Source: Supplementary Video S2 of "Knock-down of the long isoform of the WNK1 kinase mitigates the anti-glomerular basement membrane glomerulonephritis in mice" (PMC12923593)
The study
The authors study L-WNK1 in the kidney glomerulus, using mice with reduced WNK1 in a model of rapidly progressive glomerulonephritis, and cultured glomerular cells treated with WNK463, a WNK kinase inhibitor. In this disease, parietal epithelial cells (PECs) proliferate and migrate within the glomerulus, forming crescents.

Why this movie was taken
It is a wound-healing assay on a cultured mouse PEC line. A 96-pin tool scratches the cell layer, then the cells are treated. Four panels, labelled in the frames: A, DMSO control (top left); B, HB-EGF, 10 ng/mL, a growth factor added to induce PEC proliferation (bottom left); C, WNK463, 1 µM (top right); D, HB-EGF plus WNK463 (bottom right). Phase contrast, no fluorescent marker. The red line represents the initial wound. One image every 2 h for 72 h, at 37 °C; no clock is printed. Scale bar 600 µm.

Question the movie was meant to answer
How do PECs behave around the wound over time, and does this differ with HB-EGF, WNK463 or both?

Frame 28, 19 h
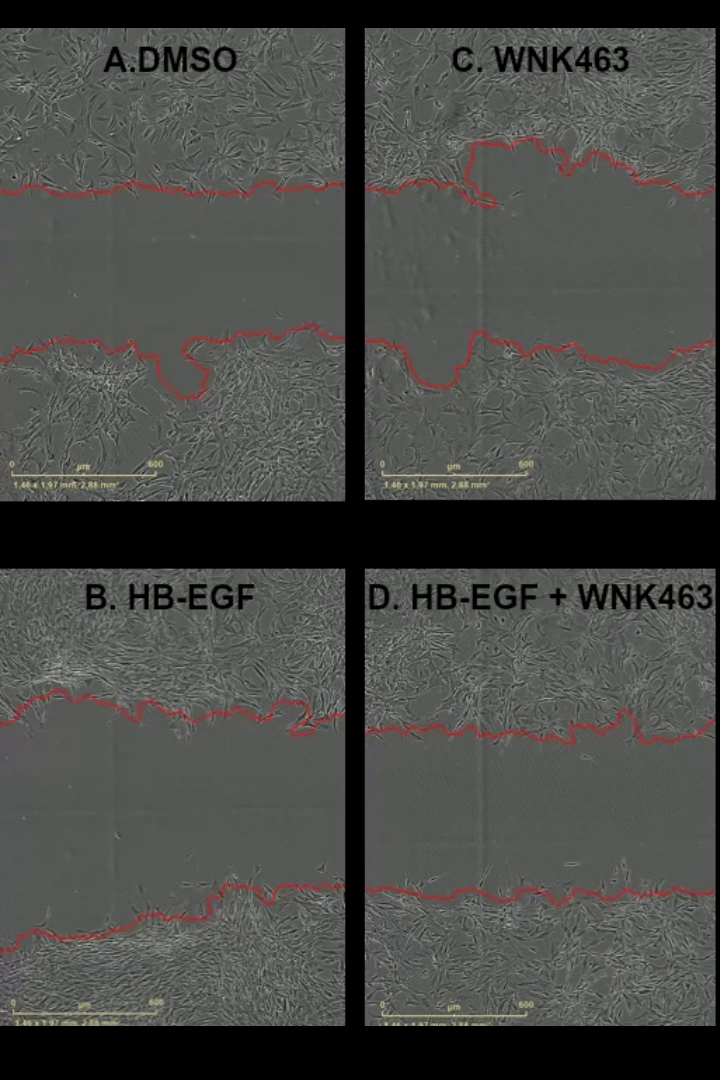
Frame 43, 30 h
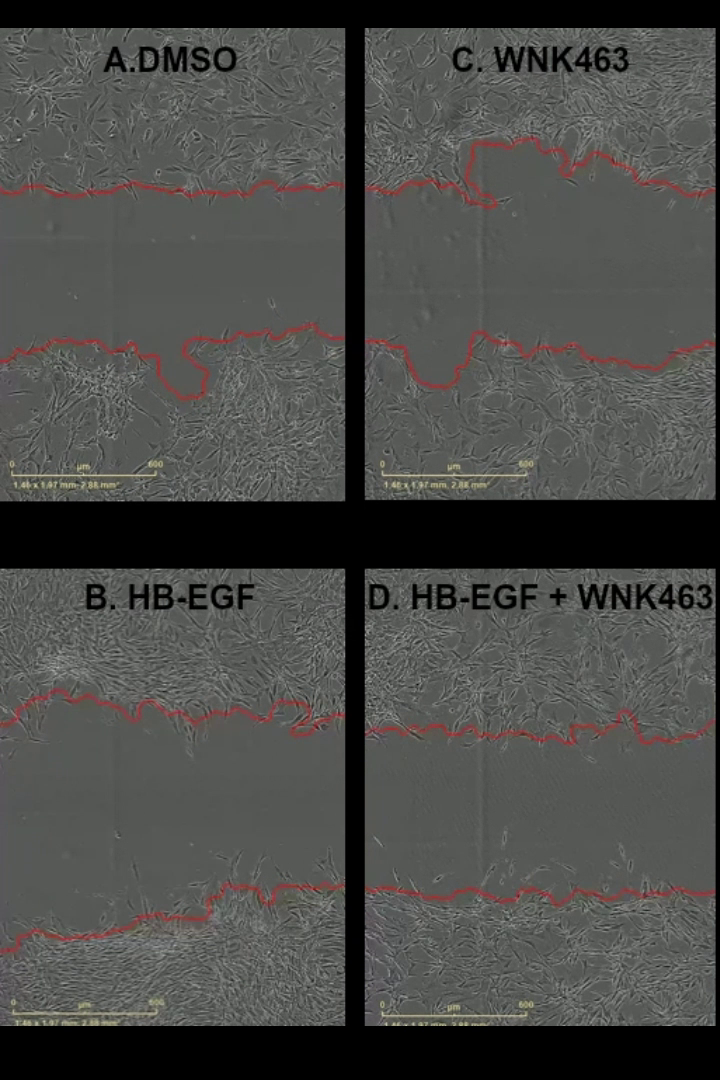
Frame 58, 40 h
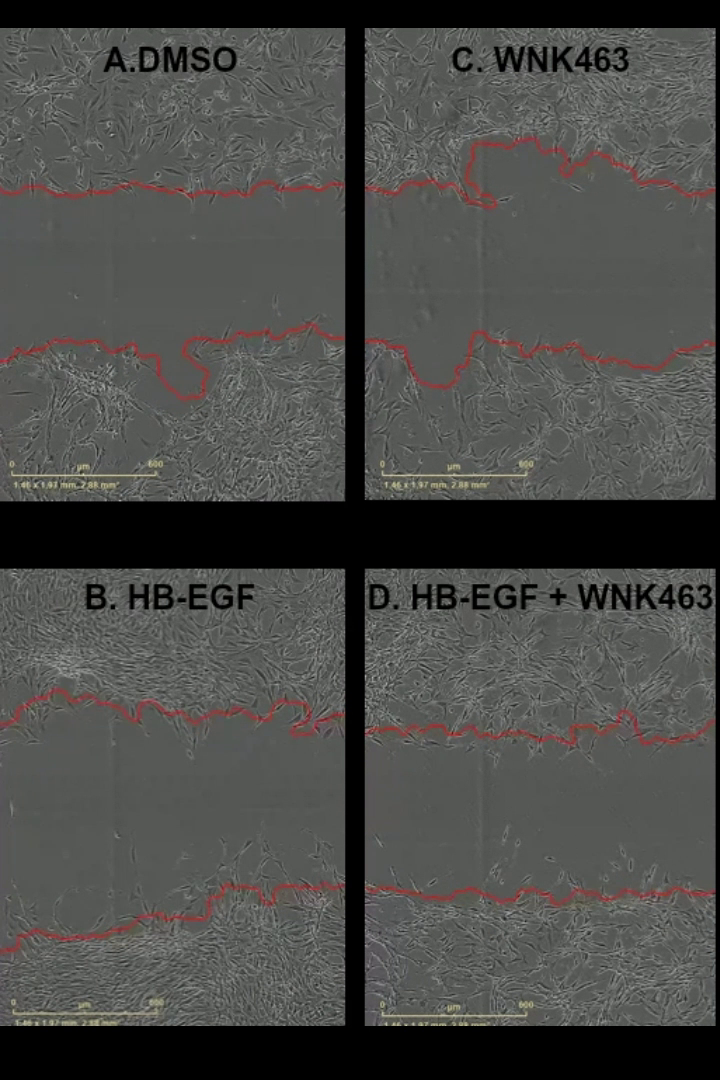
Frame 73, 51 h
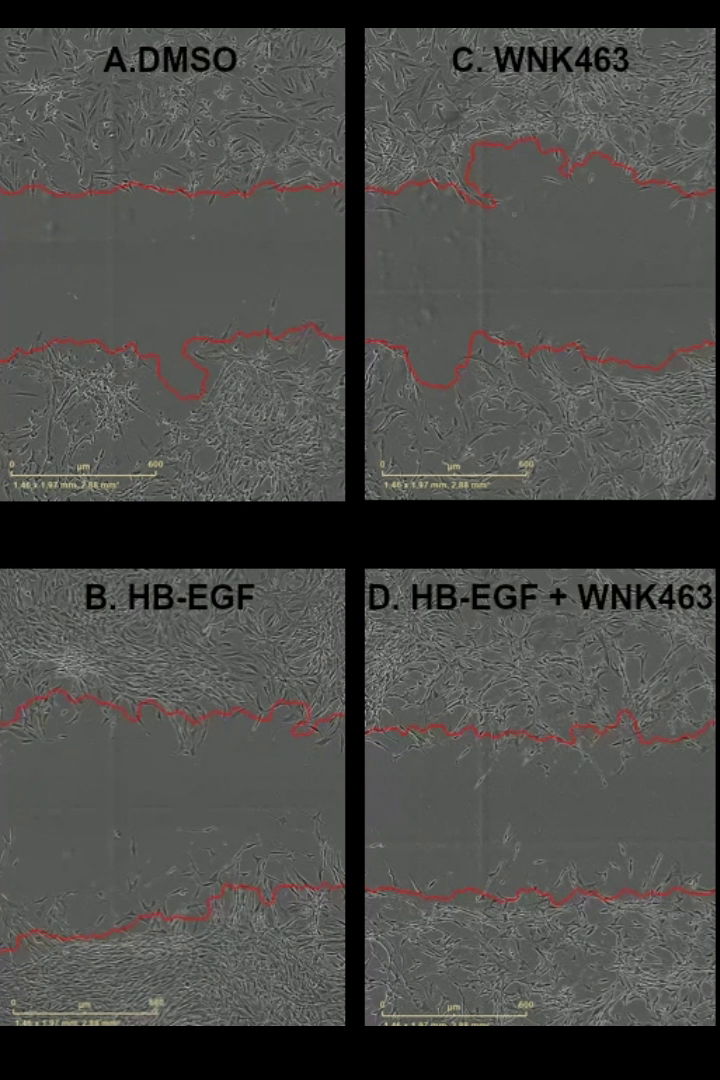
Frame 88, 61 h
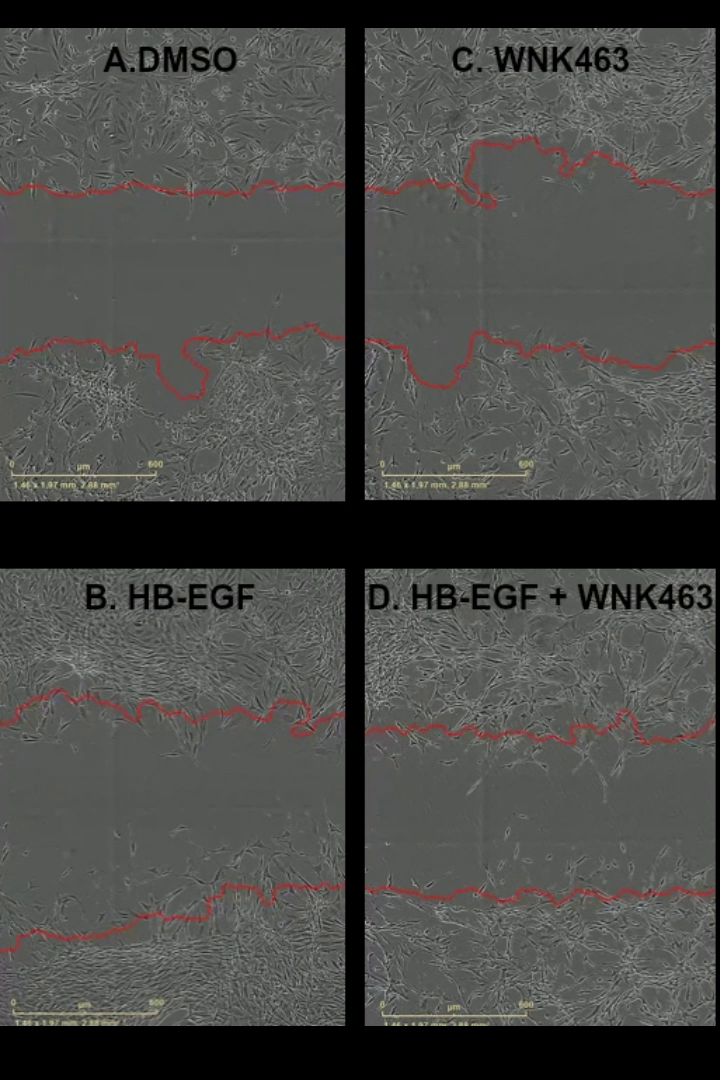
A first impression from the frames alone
Cell orientation behind the edge may decide where HB-EGF-treated PECs leave the sheet. Along one margin in one medium, exit is uneven. Where PECs behind the line point toward the gap (the raised block and its neighbour), a multi-cell loose front builds from about 16 h. Where spindle cells lie in streams parallel to the line, far fewer leave. This comparison within one edge avoids differences between wells. Inference: HB-EGF supplies motility, while the nematic order of the sheet steers it, since cells aligned with the edge would crawl along it rather than out. This could also explain the upper/lower asymmetry. Local density, damage from the pin and the convex shape of the block are confounded with orientation.

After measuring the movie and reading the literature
Cell alignment at most weakly predicts wound-edge escape
In a scratch assay, kidney cells given a growth factor seemed to leave the sheet only where they were not lying along the edge, but cells lying along it left equally early, and across four edges alignment was at most a weak, unproven predictor of leaving.

What is missing comes first: no replicate wells, no tracked cells and no imposed alignment, so cause is untested. The visible contrast is one pair of stretches, on one edge, in one well.

The first reader proposed that parietal epithelial cells given HB-EGF leave the sheet where they point at the gap, and stay where they lie along the edge. The alignment difference is real. Cells on the sloping stretch lie along the edge for the whole movie (score -0.46). The raised block is mixed (+0.03), not gap-pointing, and its right neighbour leans parallel (-0.28).

The exit difference is briefer than described. Exited area is near equal at 25 h (6.7 against 6.9), about twofold higher at the block from roughly 34 to 59 h, and nearly level at 70 h (17.5 against 21.0). The parallel-leaning neighbour ends highest.

Over 60 bins on four HB-EGF edges, initial alignment alone did not predict exit (r 0.03 to 0.13), and the most parallel and most outward-pointing thirds of bins released similar amounts. Simulated effects show that the four edges would have revealed a correlation of 0.5 in 98% of runs, but one of 0.2 in only 17%. A strong rule is therefore disfavoured; a weak one is open.

One test went against a flat denial. With image texture, edge shape and slope held fixed, alignment predicted exit at 25 h on 4 of 4 edges (mean 0.36, p about 0.01), and not on the four edges without HB-EGF. But this rests on texture as the stand-in for density: four other stand-ins gave 0.19 to 0.24, none significant. Many tests were run without correction, and control edges release too few cells for a fair contrast. This early signal also does not match the block's later lead.

On the slope, individual cells turn and cross the line, but the front row as a band never becomes outward-pointing. Late on, a strip there empties from 1.00 to 0.55 coverage while the block stays filled. Whether alignment limits refilling is inference; the correlation is not significant, and another stretch empties too.

The paper plots only whole-wound confluence; Fig. 6C shows this field without comment. The nearest known result, epithelial sheets on grooved silk advancing about threefold less well across the grooves, makes the idea familiar. What would be new is spontaneous alignment doing this in these cells, weakly and with HB-EGF; I give that one in four. Replicate wells with nuclear labels would settle it.

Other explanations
1. Orientation strongly decides exit, as titled: about 5%. For: block lead at 34-59 h; one 44-px test r = 0.45, p 0.05. Against: equal exit to 25 h, near convergence at 70 h, parallel-leaning neighbour highest, unadjusted bins null.
2. Weak early steering under HB-EGF: about 25%. For: adjusted r 0.3-0.4, 4 of 4 edges, about 0 in control edges. Against: vanishes unadjusted and weakens with other density proxies; mismatched in time with the block's lead, which is after 30 h.
3. Orientation gates refilling rather than first exit: about 12%. For: strip 4-18 px behind the slope empties 1.00 to 0.55, block 0.99 to 0.88. Against: S versus depletion -0.19 to -0.41, never below p 0.09; far-left edge, whose outer row is normal-leaning, also empties (0.98 to 0.63).
4. Pin damage or compacted rim: untested. The slope has a bright rim at 0 h, texture SD 20 vs 15, and is where texture and S are most confounded (r = -0.63).
5. Density: block and slope match on four proxies (for example 0.020 vs 0.021 peaks per px), so crude density does not explain the pair. True cell counts unavailable.
6. Convexity: little support for it as the driver (r with exit at 25 h -0.35, 0.03, -0.34, -0.76, wrong sign).
7. Artefact: drift and sharpness stable; sideways drift of freed cells blurs late bins.

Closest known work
Nearest: PMC3504005 (opened): corneal epithelial sheets on grooved silk advance about 3-fold less efficiently across than along the grooves; leader cells seem absent at the across edge. Same kind of rule; differs in imposed topography and cell type. Left as new, if real: spontaneous order in PECs, only under HB-EGF, and weak.
PMC5218412 (opened): fibroblasts on aligned fibres close wounds faster along the fibres; imposed alignment.
PMC10366257 (opened): stretch-aligned osteoblasts migrate roughly along their alignment; no wound edge reported in what I read.
PMC4799373 (opened): fibroblasts at a 3D gap edge migrate tangentially, those farther back radially.
PMC6110746 (opened): follower-cell stress and shape set where leaders emerge; not nematic direction.
PMC12527913 (opened): convex edges favour crawling.
PMC13290391 (opened): HB-EGF speeds HaCaT sheets and aligns traction in the bulk; no exit-versus-orientation map found.
PMC8478414 (opened): confined fibroblasts align radially at pattern edges.
No paper on PEC sheet orientation found.

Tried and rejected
Unadjusted bin tests over bin widths 12-44 px, several times, bands and thresholds: null apart from one p = 0.05. My own first conclusion, that no orientation signal exists at all, was rejected after covariate adjustment, then softened again by other density proxies. Convexity as driver. Upper/lower asymmetry as an orientation effect: B upper is less parallel (-0.17) than B lower (-0.24) but exits half as much. 'Slope row turns outward' as a band-wide claim: S at 4-14 px fluctuates between -0.47 and -0.02 and never becomes positive, so only individual cells are seen to turn.

